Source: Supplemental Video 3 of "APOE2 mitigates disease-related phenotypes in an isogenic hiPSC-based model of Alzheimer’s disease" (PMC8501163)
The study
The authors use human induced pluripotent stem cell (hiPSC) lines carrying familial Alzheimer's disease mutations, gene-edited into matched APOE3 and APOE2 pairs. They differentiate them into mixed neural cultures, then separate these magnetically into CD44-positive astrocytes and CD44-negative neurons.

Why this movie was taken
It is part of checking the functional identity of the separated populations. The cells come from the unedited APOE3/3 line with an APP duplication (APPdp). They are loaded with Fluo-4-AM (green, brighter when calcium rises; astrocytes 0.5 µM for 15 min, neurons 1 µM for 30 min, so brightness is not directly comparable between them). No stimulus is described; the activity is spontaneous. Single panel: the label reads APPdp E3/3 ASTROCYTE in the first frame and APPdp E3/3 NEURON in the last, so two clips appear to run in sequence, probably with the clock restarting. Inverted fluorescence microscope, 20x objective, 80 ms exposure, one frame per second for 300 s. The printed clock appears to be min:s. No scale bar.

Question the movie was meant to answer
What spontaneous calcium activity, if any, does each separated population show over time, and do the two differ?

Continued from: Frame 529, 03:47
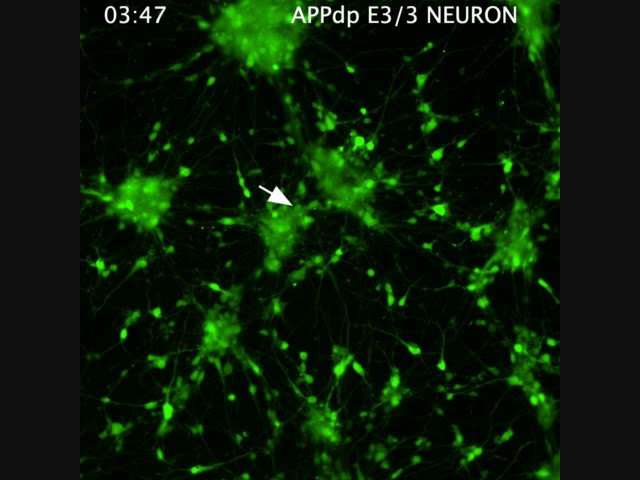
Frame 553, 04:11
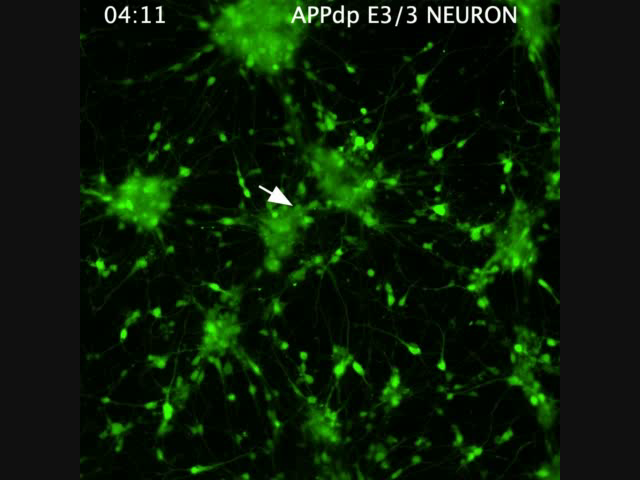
Single neurons remain active from 03:47 to 04:11 while the population as a whole stays quiet. The first marked soma fires again near 03:53 and 04:05, roughly tripling in Fluo-4 and recovering within about ten seconds each time. The cell at the present arrow rises at 03:57 by about half and again at 04:07. Both therefore repeat the same fast cycle of entry and clearance, which fits spike bursts with working pumps and Na⁺/Ca²⁺ exchange.

The isolated soma off the edge of a cluster starts its next slow event at about 04:09, again about a minute after the last. A soma at the end of a neurite from another cluster rises at about 03:47, and one scattered soma climbs in steps, each short rise starting before the last has cleared.

The cluster edge and the bridge beside the arrowed cell do not follow it, so recurrent drive strong enough for a shared burst is not visible. Connections may be sparse or immature. Somata that stay bright without change more likely reflect dye load or cell thickness than continuous firing, and isolated spikes could still pass unseen.

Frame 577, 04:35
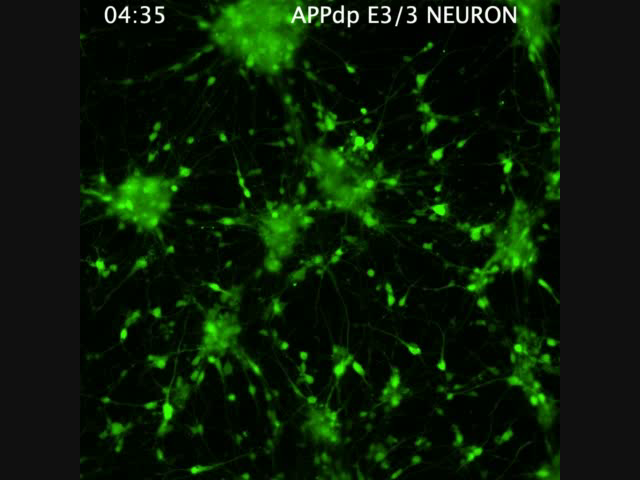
A small soma in the neuron fraction starts a strong spontaneous calcium rise at the end of this interval. It sits just off the edge of a dense cluster, next to a brighter soma. It is only faint in Fluo-4 through 04:33, then more than doubles by 04:35. It held a steady level for over four minutes before this, so it had not been firing enough to raise its calcium. A rise within two seconds fits a short spike burst opening voltage-gated calcium channels, or ER release in an immature cell. A small object drifting into focus is also possible until the signal is followed. It is a different cell from the one that rose at 02:15.

Repeat firers continue. The first marked soma has another transient at about 04:17, the soma on the neurite bundle doubles at about the same time, a soma at the end of a neurite from the cluster rises at 04:23, and the cell that carried the second arrow rises at 04:27. The adjacent cluster and neighbouring soma do not rise with the new cell, so recruitment is not visible. Each cell still follows its own timing.

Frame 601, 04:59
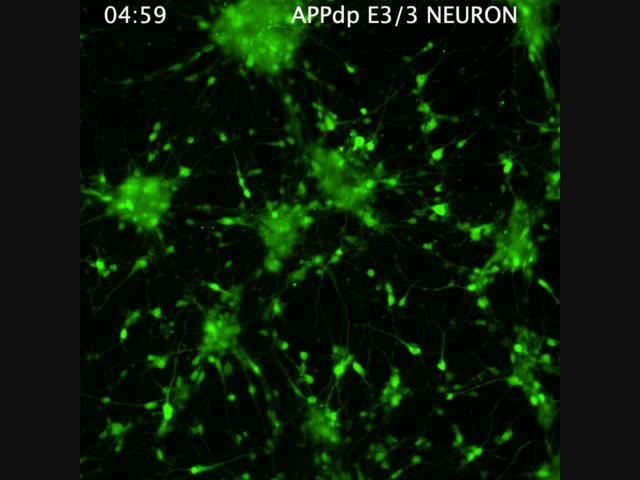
The cell that rose at 04:35 clears its calcium again, which supports a true spontaneous transient. Its small soma, just off the cluster edge beside a brighter soma, loses half of its Fluo-4 rise in about ten seconds and is faint again by 04:59. An abrupt rise and a smooth decay fit a short spike burst opening voltage-gated channels, or ER release in an immature cell, followed by pumping and Na⁺/Ca²⁺ exchange. Recovery makes lasting injury unlikely. The neighbouring soma and neurites hold steady.

Other cells still fire separately: a scattered soma rises at about 04:47 and recovers, and the soma on the neurite bundle flashes again near 04:53.

Across both clips, spontaneous activity is uncoordinated but clearly present. In the neuron fraction a few dozen cells rise at least once, many of them repeatedly, mostly recovering within ten to thirty seconds. The astrocytes show fewer events, from transients cleared within fifteen seconds to one plateau that took about three minutes to resolve. That hints at different calcium handling, but with different dye loading and no stimulus it cannot establish cell identity or an APP effect.

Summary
In both CD44-separated populations most cells hold a steady resting calcium level, presumably through balanced entry and pumping, while some generate spontaneous rises.

The astrocytes, a layer of flat and process-bearing cells, are sparsely active. The first marked cell rises from about 01:10, climbs again at 02:36, starts to recover after 03:15 and is near rest by 04:24. So long a plateau suggests continued entry more than one IP3-driven ER release, and its recovery argues against lasting injury. In striatal neurons, store-operated channels have been linked to calcium rises lasting up to about 300 s (PMC6927941). Other astrocytes give brief transients (00:12, 02:22, 03:12, 04:00), a second marked cell rises from 04:26 and has partly recovered by 05:00, and a third lights up from 04:52.

The neurons gather in clusters joined by neurites, and many single somata fire transients throughout. The first marked soma fires at least ten times, with bouts at about 00:03, 01:03, 01:51, 02:45 and 03:53. The second, at a cluster edge, gives frequent short rises. Spike bursts opening voltage-gated channels could explain these, but voltage was not recorded. No wave or shared burst appears in either population.

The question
The movie answers this largely, within one line and one field each. Both populations are spontaneously active, and every event stays within one cell. They differ in how much and how fast. About one in ten bright spots in the neuron clip shows a fast rise of at least 35%, often repeatedly (78 rises in 29 spots), against about one in 25 in the astrocyte clip (12 rises in 10 spots). Since about one spot in 80 passes the same test on inverted traces, the weakest astrocyte events are uncertain. The marked neuron rises within four seconds and clears in about ten (01:03, 01:51), whereas the two marked astrocytes rise over about ten seconds and clear over tens of seconds to minutes. The ranges overlap, because some astrocytes recover within fifteen seconds and some neurons stay raised for a minute or more. Dye loading differs, single spikes are unresolved, and the movie cannot by itself prove cell identity or an APP effect.

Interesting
1. One isolated soma off the edge of a neuron cluster rises at about 00:15, 01:17, 02:15, 03:15 and 04:09, with 54 to 62 s between onsets. This could be a slow rhythm within the cell, from ER filling and release or slow bursting. Moderate confidence, since five events in one cell are few. Test: longer recordings with tetrodotoxin, calcium-channel blockers and SERCA block.

2. Puncta in many astrocytes lose about 40% of their contrast over the clip while somata lose only about 5%. The dark spots in some cells are already there at 00:00. Dye in vesicles may be bleaching or leaving, but fine detail softens across the field, so slow defocus may explain much of it. Fairly sure of the fading, unsure of the cause. Test: LysoTracker co-labelling, lower light doses and focus lock.

3. Calcium spreads within astrocytes but not between them. The second marked cell's process follows its body by about five seconds, and the third cell fills from one end in about eight (04:52 to 05:00), yet neighbours stay still. Neurons near each other also fire no more together than chance. Coupling or synaptic drive may be weak. Moderate confidence. Test: uncaged IP3 or local ATP in astrocytes with gap-junction block; paired recordings and faster imaging in neurons.

